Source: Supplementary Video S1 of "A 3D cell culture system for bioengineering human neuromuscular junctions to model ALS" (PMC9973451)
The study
The authors grow 3D human skeletal muscle tissue from primary myoblasts (plus some fibroblasts) in a fibrinogen/Geltrex hydrogel, anchored between Velcro hooks in dumbbell-shaped silicone dishes, alone or with iPSC-derived motoneurons.

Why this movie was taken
It is part of testing the function of muscle tissue grown without motoneurons. 100 µM acetylcholine is added directly to the dish. Single greyscale view without a fluorescent marker; the muscle tissue is the dark vertical band. The methods give a 10× magnification, 30 frames per second and 37°C for 3 min recordings; this file has 52 frames, and its playback speed and the moment of addition are not stated. A white horizontal bar, sometimes with a thin blue line, is drawn at the right; its meaning is not stated. No clock or labelled scale bar.

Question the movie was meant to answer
Does the position or shape of the muscle tissue change during the recording with acetylcholine, and if so when, how far and in which direction?

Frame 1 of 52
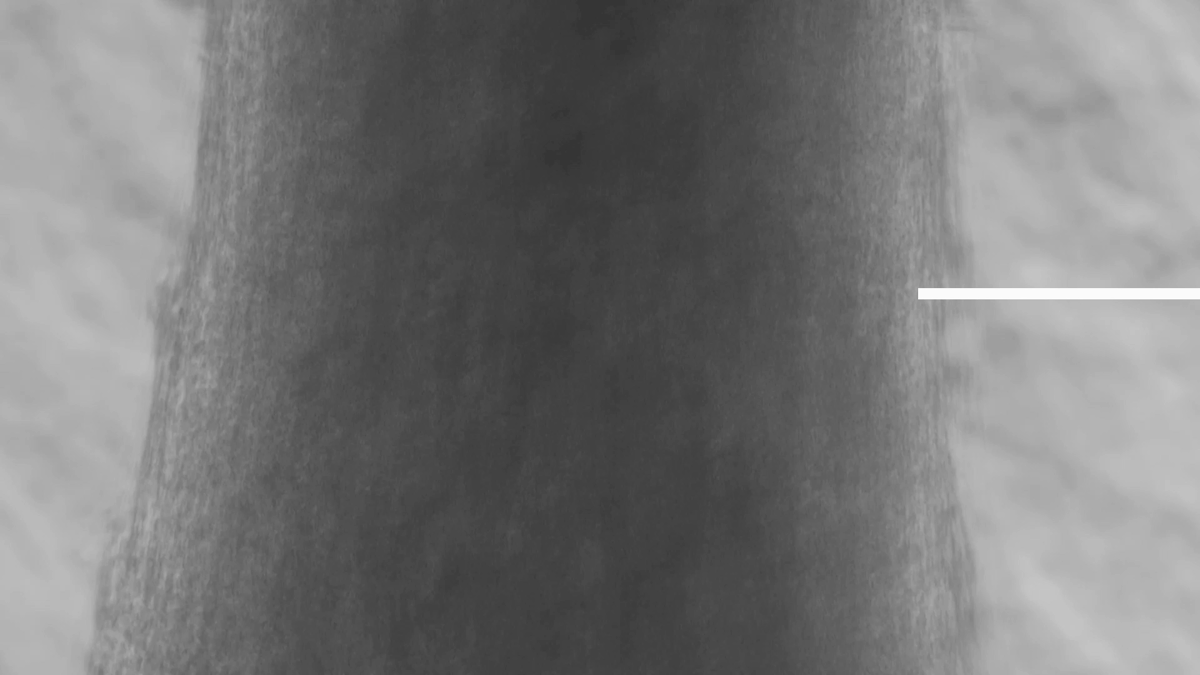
This tissue is a band of human skeletal muscle built from myoblasts that, in such cultures, fuse into multinucleated myotubes within a fibrin-based gel, alongside some fibroblasts. Pulling against two fixed anchors, the cells compact the gel and align along the line of tension. The fine lengthwise streaks at both margins fit that alignment, although individual myotubes cannot be resolved; the core is dark because thick, dense tissue blocks transmitted light. The band widens toward one end, possibly where it flares toward an anchor outside the field.

No motoneurons are present, so the added acetylcholine stands in for the nerve. In skeletal muscle it opens nicotinic receptors, sodium entry depolarises the membrane, voltage sensors in the T-tubules trigger calcium release from the sarcoplasmic reticulum, and myosin pulls on actin. A response would therefore show that the myotubes have working receptors coupled to a contractile apparatus. Because the ends are held, shortening should appear as the tissue sliding along its axis or its margins shifting, and sustained acetylcholine could later desensitise the receptors.

The band is intact and sharply bounded, but one still frame cannot say whether it is resting or already contracting, or whether acetylcholine has arrived. This outline is the reference position for what follows.

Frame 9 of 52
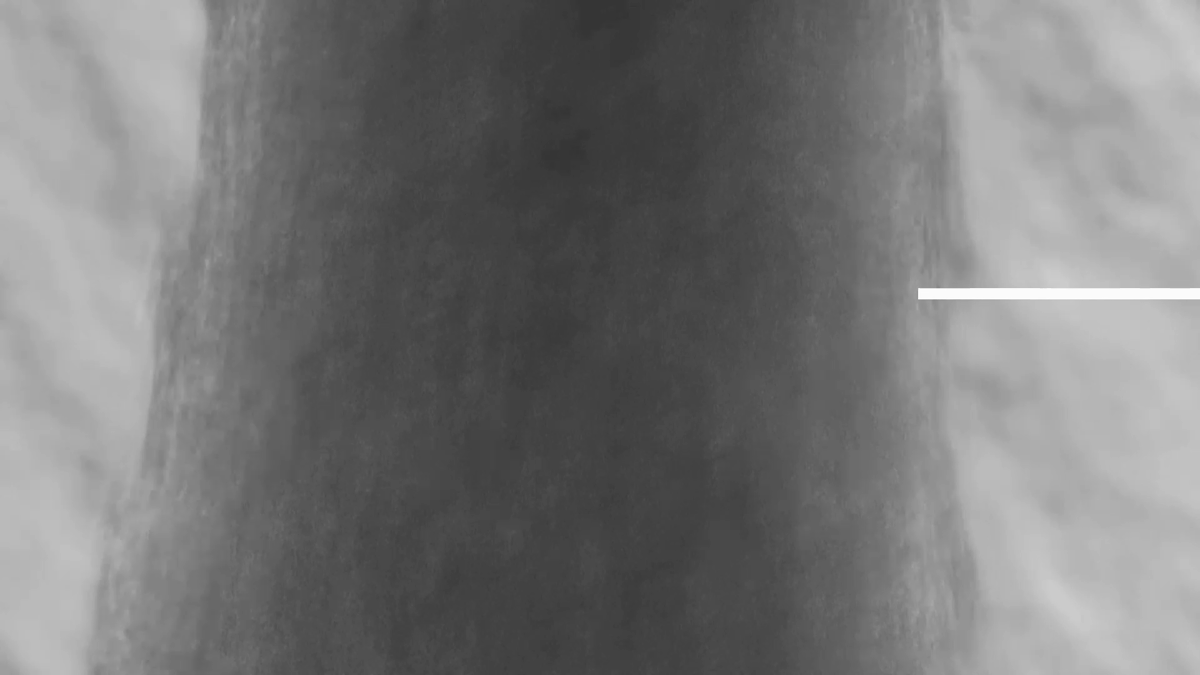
The muscle tissue stays at rest, or at a steady tension, through frame 8: its margins and lengthwise streaks hold their positions, with no twitching. The first disturbance comes abruptly between frames 8 and 9. The fine texture of the margins softens, and a small shoulder on one margin flattens and seems to lie slightly nearer the narrow end, while the dark core and overall width barely change.

This could be the start of a contraction, with superficial myotubes drawing the margin along the tissue's axis or lifting it out of focus. However, the pattern in the surroundings changes at the same moment, which muscle shortening alone would not readily explain. Adding fluid, probably the acetylcholine, could disturb the medium and bend the light, or shift the tissue passively; compression blur may also hide core movement. I would therefore not yet call this a receptor-driven contraction. A coherent, sustained displacement of the tissue in the following frames would make that reading stronger.

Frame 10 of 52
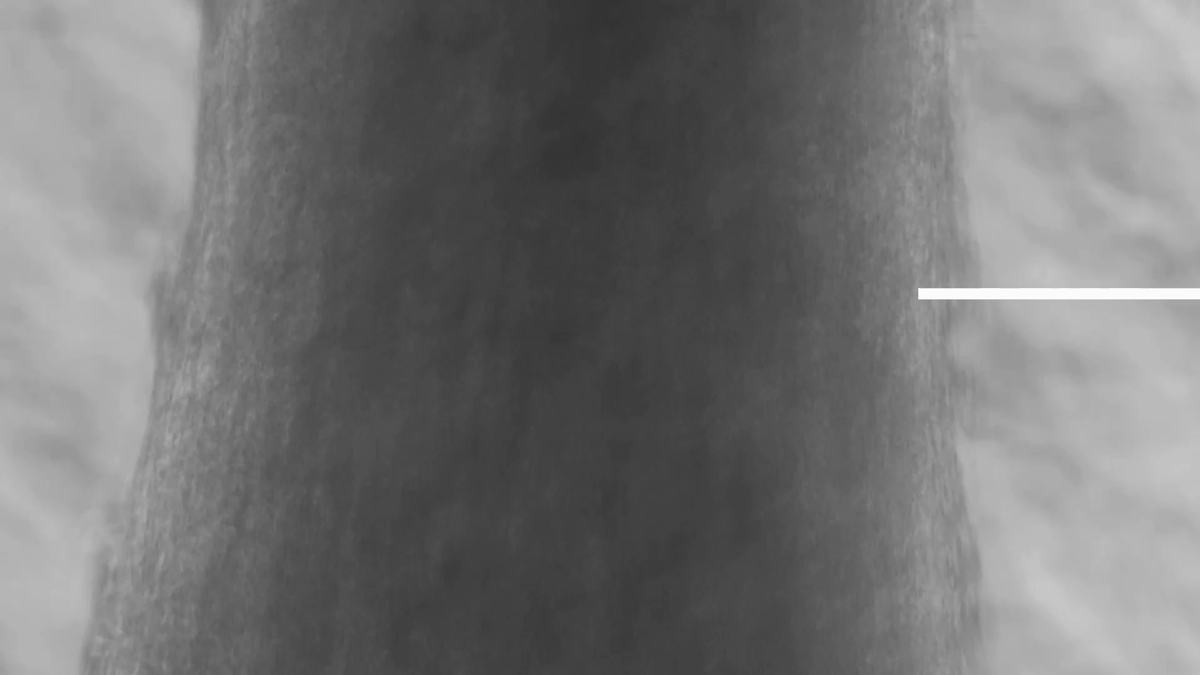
The muscle tissue begins to change shape, with very little travel. Between frames 9 and 10, landmarks in the core and along one margin move only slightly, by up to about 1% of the band's width and toward the narrow end. Those landmarks also close up along the axis by about 1.5% and spread across it by about 1%, and both margins sit slightly farther out. Shortening with thickening is what myotubes would do if they started to contract in this segment.

The two shoulders on one margin seem to slide the other way, toward the wide end, by roughly 5% of the width. The fine texture just inside them does not follow, so they are probably places where the shifting background pattern meets the silhouette, not tissue landmarks.

The surroundings partly recover from their sideways shift at frame 9, so light is still being bent, probably by moving fluid. A strain this small could come from that or from a change of focus. If the shortening grows and stays once the surroundings settle, contraction would be the better reading.

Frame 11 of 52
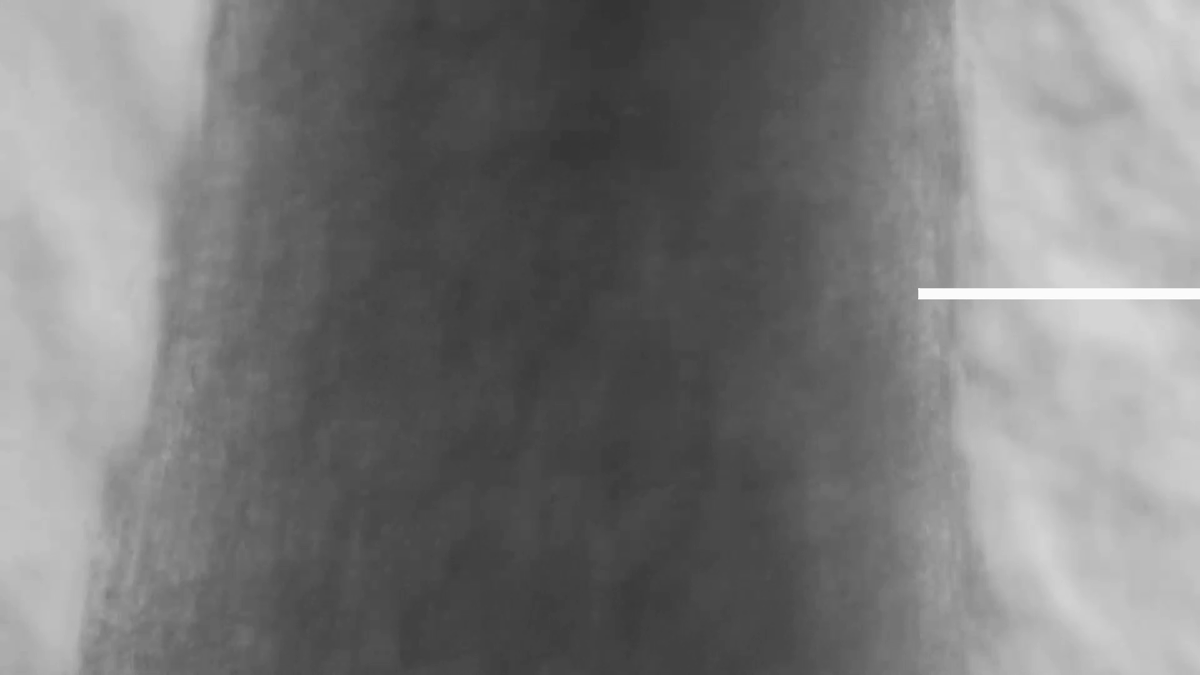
The muscle tissue shortens and broadens a little more, and drifts slightly toward the narrow end. Core landmarks travel about 1% of the band's width that way and about half a percent toward the marker-line side. They also draw together along the axis by roughly another 1% and apart across it by about 1.5%. That pattern fits myotubes in this segment continuing to contract.

The shoulders on one margin seem to jump much farther, by about 12% of the width, but the tissue inside them does not make this jump and the opposite margin has no matching one. At the same moment the surroundings beside that margin brighten, blur and shift sideways. The jump is therefore an optical change in the silhouette, not the band swinging as a unit.

This is the most disturbed image so far, probably because fluid is moving over the tissue, and the margin texture is blurred. The strain measured here is correspondingly uncertain. Whether it survives when the surroundings clear should show if it is real shortening.

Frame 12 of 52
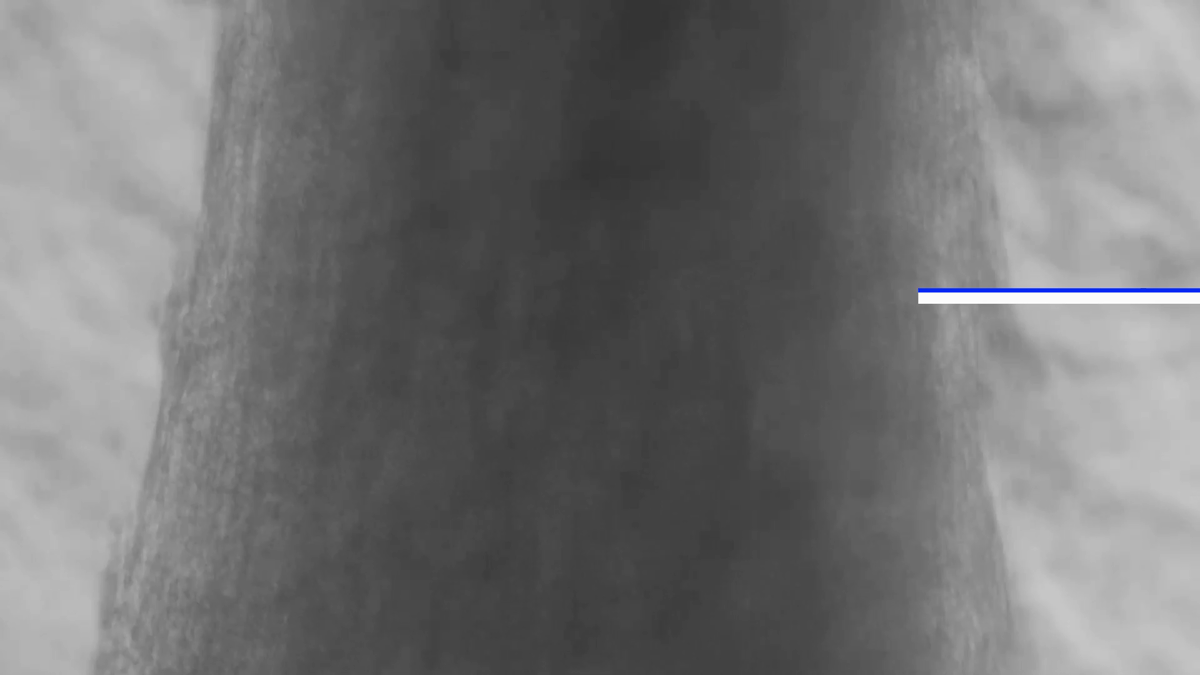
The muscle tissue is now measurably shorter and broader than before the disturbance. Since frame 9 its core landmarks have closed up along the axis by about 4% and spread across it by roughly 4–5%, and the outline is wider by about 2–4% in places. The surroundings have returned nearly to their first pattern, so bent light no longer explains the change. A magnification error would not shorten one axis while widening the other. Myotubes in this segment are probably contracting, which is what acetylcholine should trigger.

The segment also moves as a whole. It slides about 2% of the width toward the wide end and, more strongly, about 3% toward the marker-line side, with both margins going together. The 15% leap of the shoulder on one margin is only the silhouette recovering as the surroundings clear.

The sideways swing suggests uneven pull across the band, or a push from fluid. The band may also have rolled or moved in depth, which could exaggerate the apparent broadening.

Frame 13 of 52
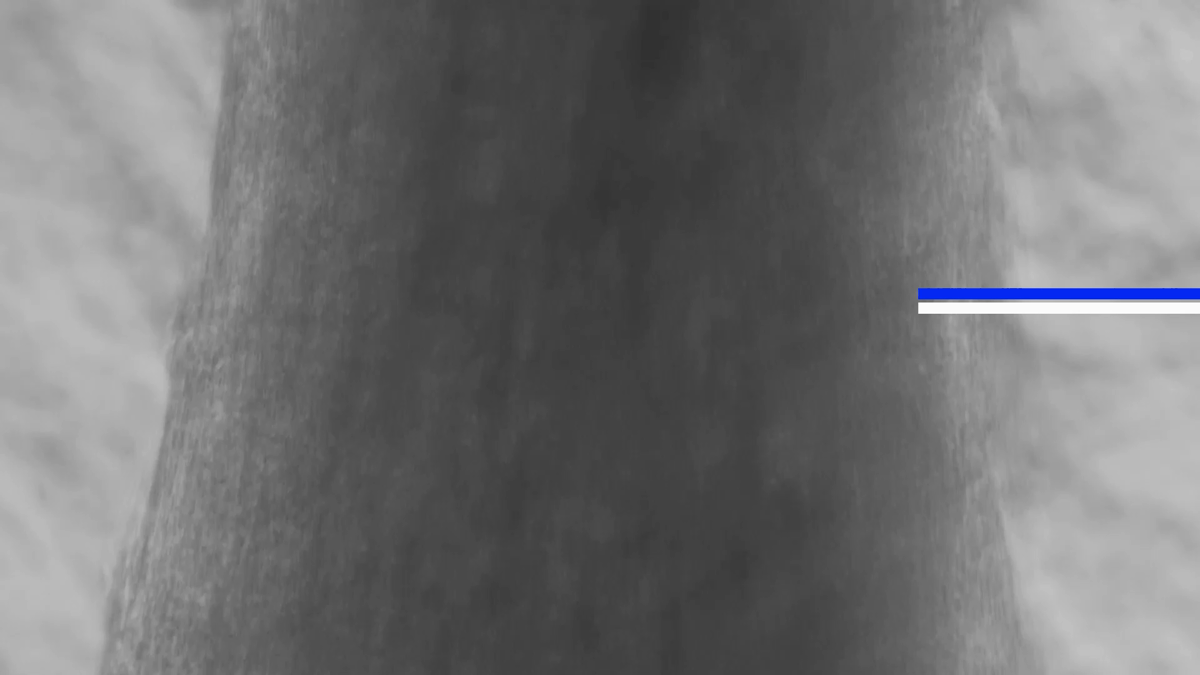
The muscle tissue now slides clearly toward the wide end while holding its shortened shape. Landmarks in the core and along both sides travel together by about 3.5% of the band's width, roughly twice the previous step, so the full thickness of the tissue moves. The segment also shifts a further 1% or so toward the marker-line side.

The axial shortening of about 4% neither grows nor relaxes, and the landmarks spread slightly more across the band. The outline remains some 2–3% wider than at the start, even though sliding toward the flared end should bring narrower tissue into view. Local contraction is therefore probably being maintained.

Myotubes beyond the wide end probably also pull harder than those on the other side, dragging this segment toward them. The surroundings are almost back to their initial pattern, so optical distortion contributes little. A push from added fluid could still carry the tissue, but it would less readily hold the band short and broad.

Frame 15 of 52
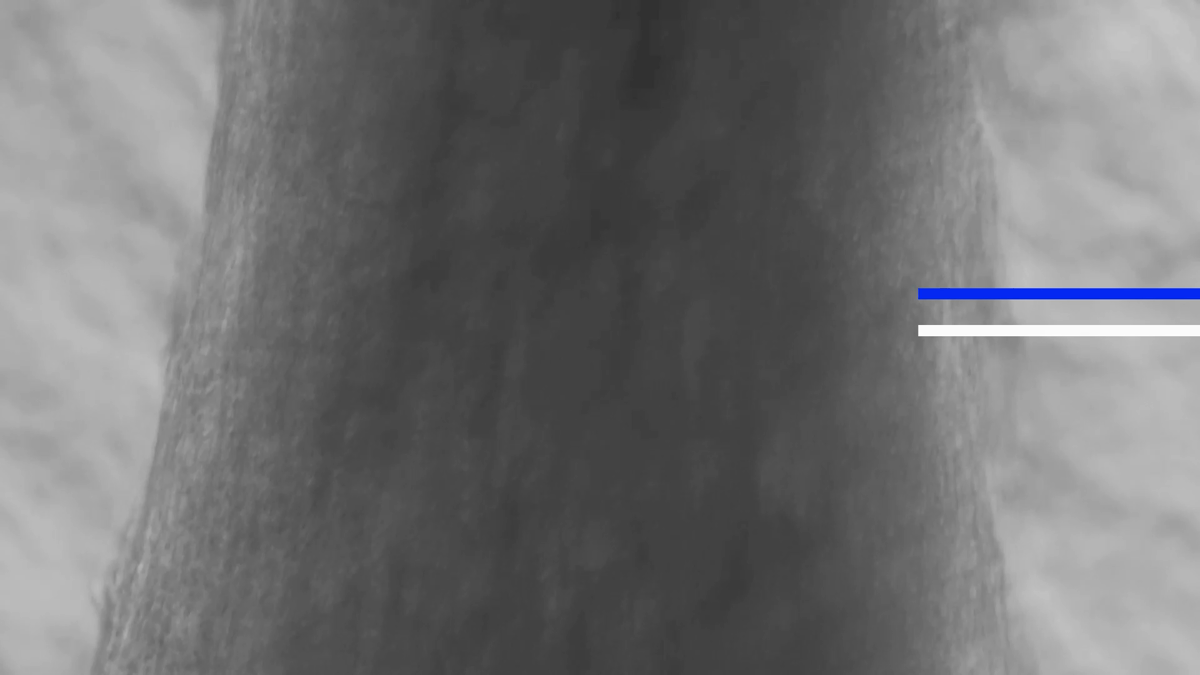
The muscle tissue keeps sliding toward the wide end at nearly the same pace, without recoil. Core landmarks and both sides move together by about 3% of the band's width. Frame 14 is a repeat of frame 13, so this is one step, not two, and the tissue is slowing only slightly. The surroundings do not travel with it, so this is motion of the tissue itself.

The sideways motion has reversed: the segment moves about 1% away from the marker-line side. Its landmarks remain about 4% closer together along the axis and still spread across it, so the local shortening is held while the segment is carried.

Myotubes nearer the wide end probably keep pulling while acetylcholine holds receptors active and calcium stays raised. The white bar moves in the same direction by a similar distance, suggesting that it marks axial position, although it has moved less than the tissue since frame 11. Slow passive settling remains possible, but would not itself explain the maintained shortening.

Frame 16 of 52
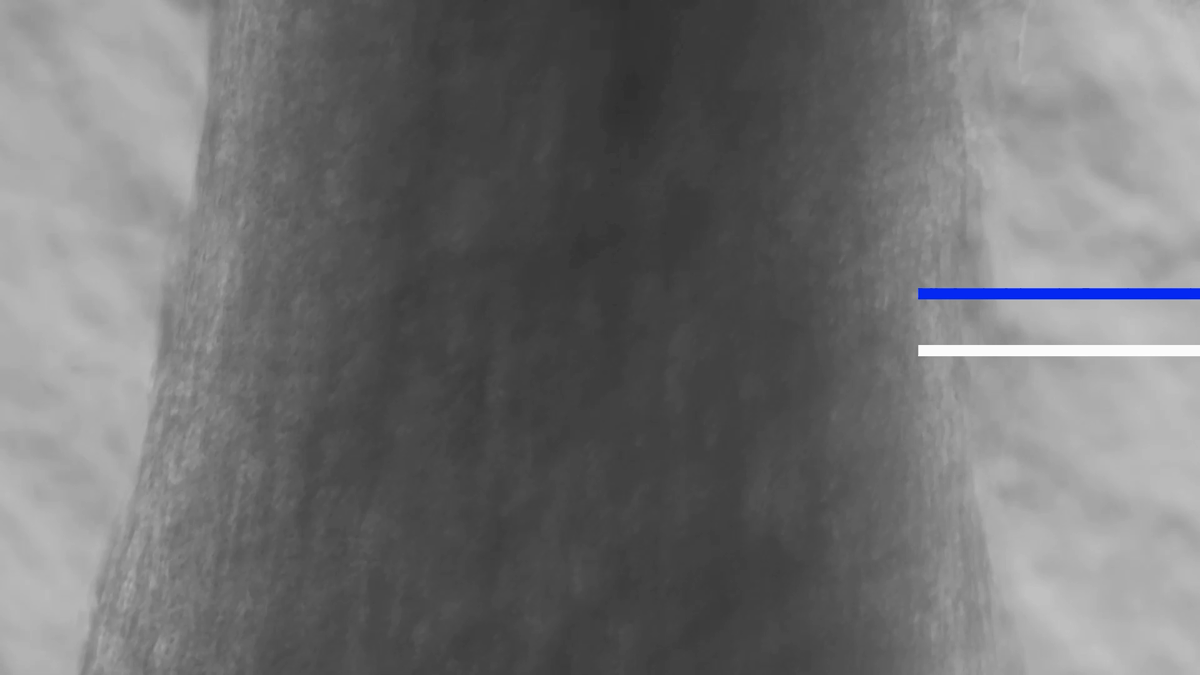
The muscle tissue is still being pulled toward the wide end at a nearly steady rate. The core and both sides move together by about 3% of the band's width, almost the same as in the previous step, so this is one continuing slide and not a new pull. The surroundings stay nearly still while the tissue slides past them, which argues against a stage shift or a simple optical disturbance.

The sideways motion away from the marker-line side strengthens to about 2% of the width, which suggests an off-axis pull, or a bowed band straightening. The segment's landmarks remain nearly 4% closer along the axis and spread across it, so most of the local shortening persists.

A sustained slide of a segment that is itself short and broad favours active force. Probably myotubes here hold their contraction while those toward the wide end pull harder, although a continued push from the fluid is not excluded. The white bar advances by a similar distance, supporting its role as an axial marker.

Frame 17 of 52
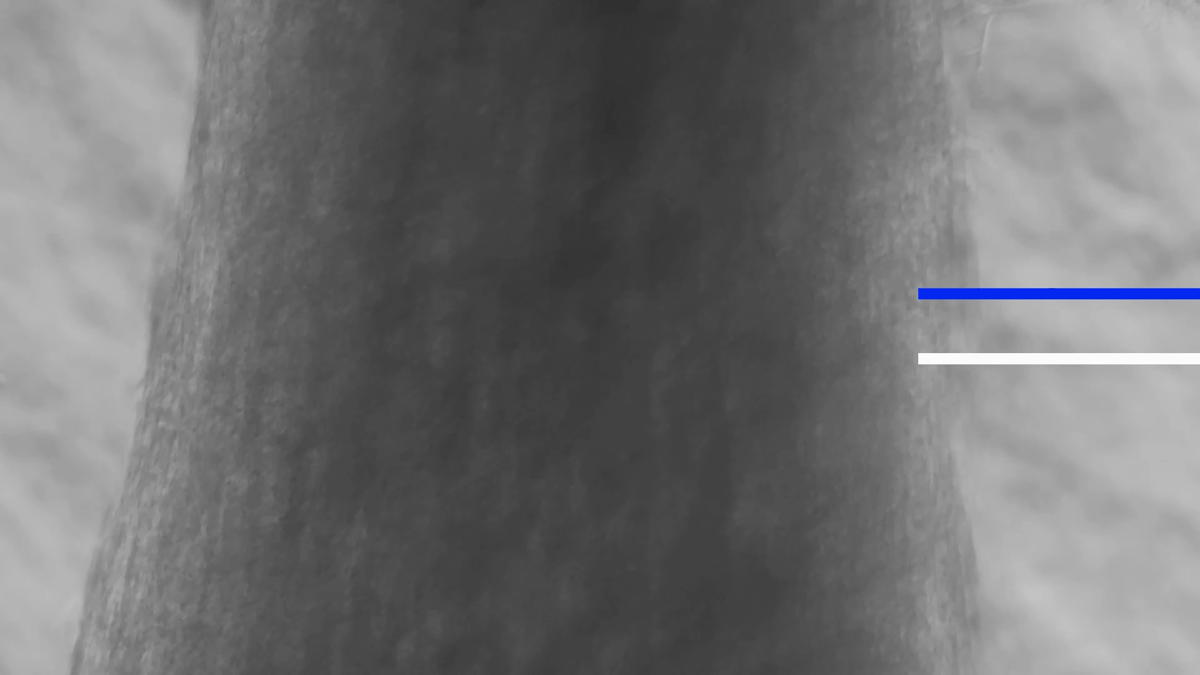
The muscle tissue now moves as much sideways as along its axis, while its slide toward the wide end slows. Core landmarks travel about 2% of the band's width toward the wide end, down from 3%, and about 2% away from the side carrying the marker lines. Both margins go with them, so the full thickness takes part. The white bar advances only about 1%, so it understates the axial slide here.

The segment remains short and broad, but its axial shortening has eased slightly, to a little over 3.5%. Local contraction is therefore mostly held and may just be starting to relax.

A held band moves sideways when its tension is uneven across its width, or when a slightly bowed band straightens. Myotubes activated unequally by acetylcholine could probably do either. However, a loose fine thread beside the narrow end moves the same way, and farther than the margin, so moving fluid may still contribute. The surroundings hold their place, which makes a stage shift unlikely.

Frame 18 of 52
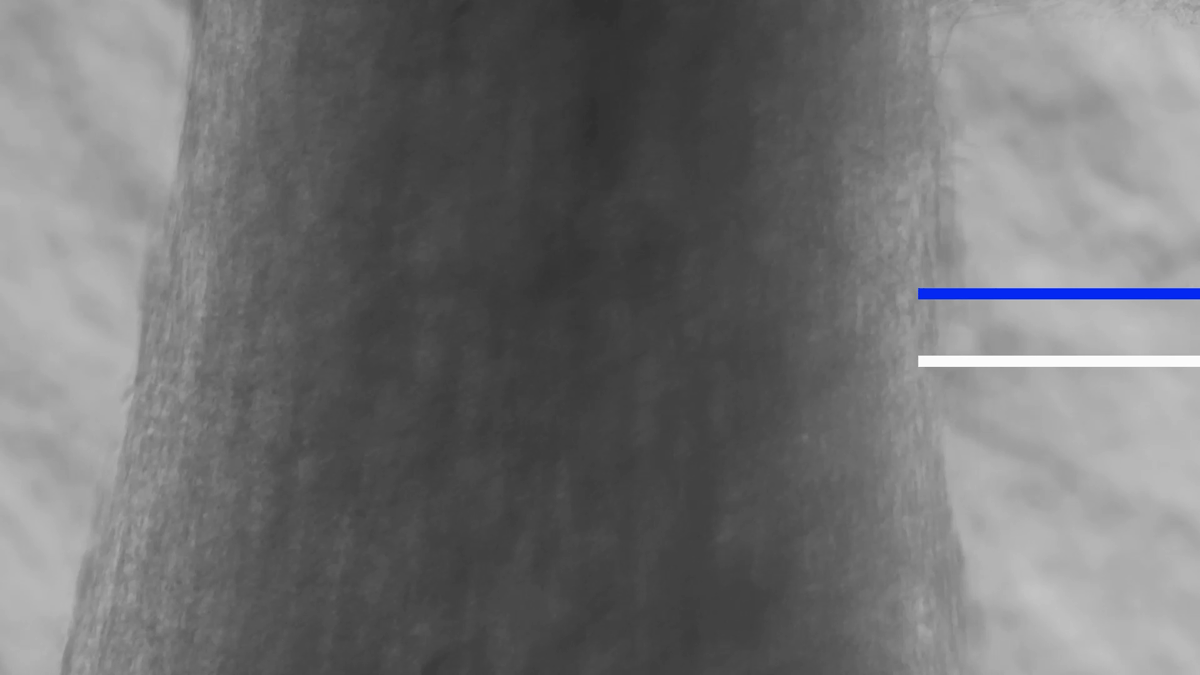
The muscle tissue is still sliding toward the wide end, more slowly, while its sideways drift continues almost unabated. Core landmarks advance about 1% of the band's width along the axis and nearly 2% away from the side carrying the marker lines. The white bar moves only a few tenths of a percent, so it now lags behind the tissue. The core moves sideways a little farther than one margin, so the band may also be rolling slightly.

The segment is beginning to lengthen again. Its axial shortening has fallen from nearly 4% two steps ago to about 3%, and its landmarks are drawing closer across the band. Local contraction is therefore probably easing before the slide has finished, which means that pull from outside this segment, or its own momentum in a viscous gel, still carries it.

The loose thread again moves farther than the margin and now lies nearer it, so fluid flow could still be pushing a compliant tissue. The nearly fixed surroundings argue against a stage shift.

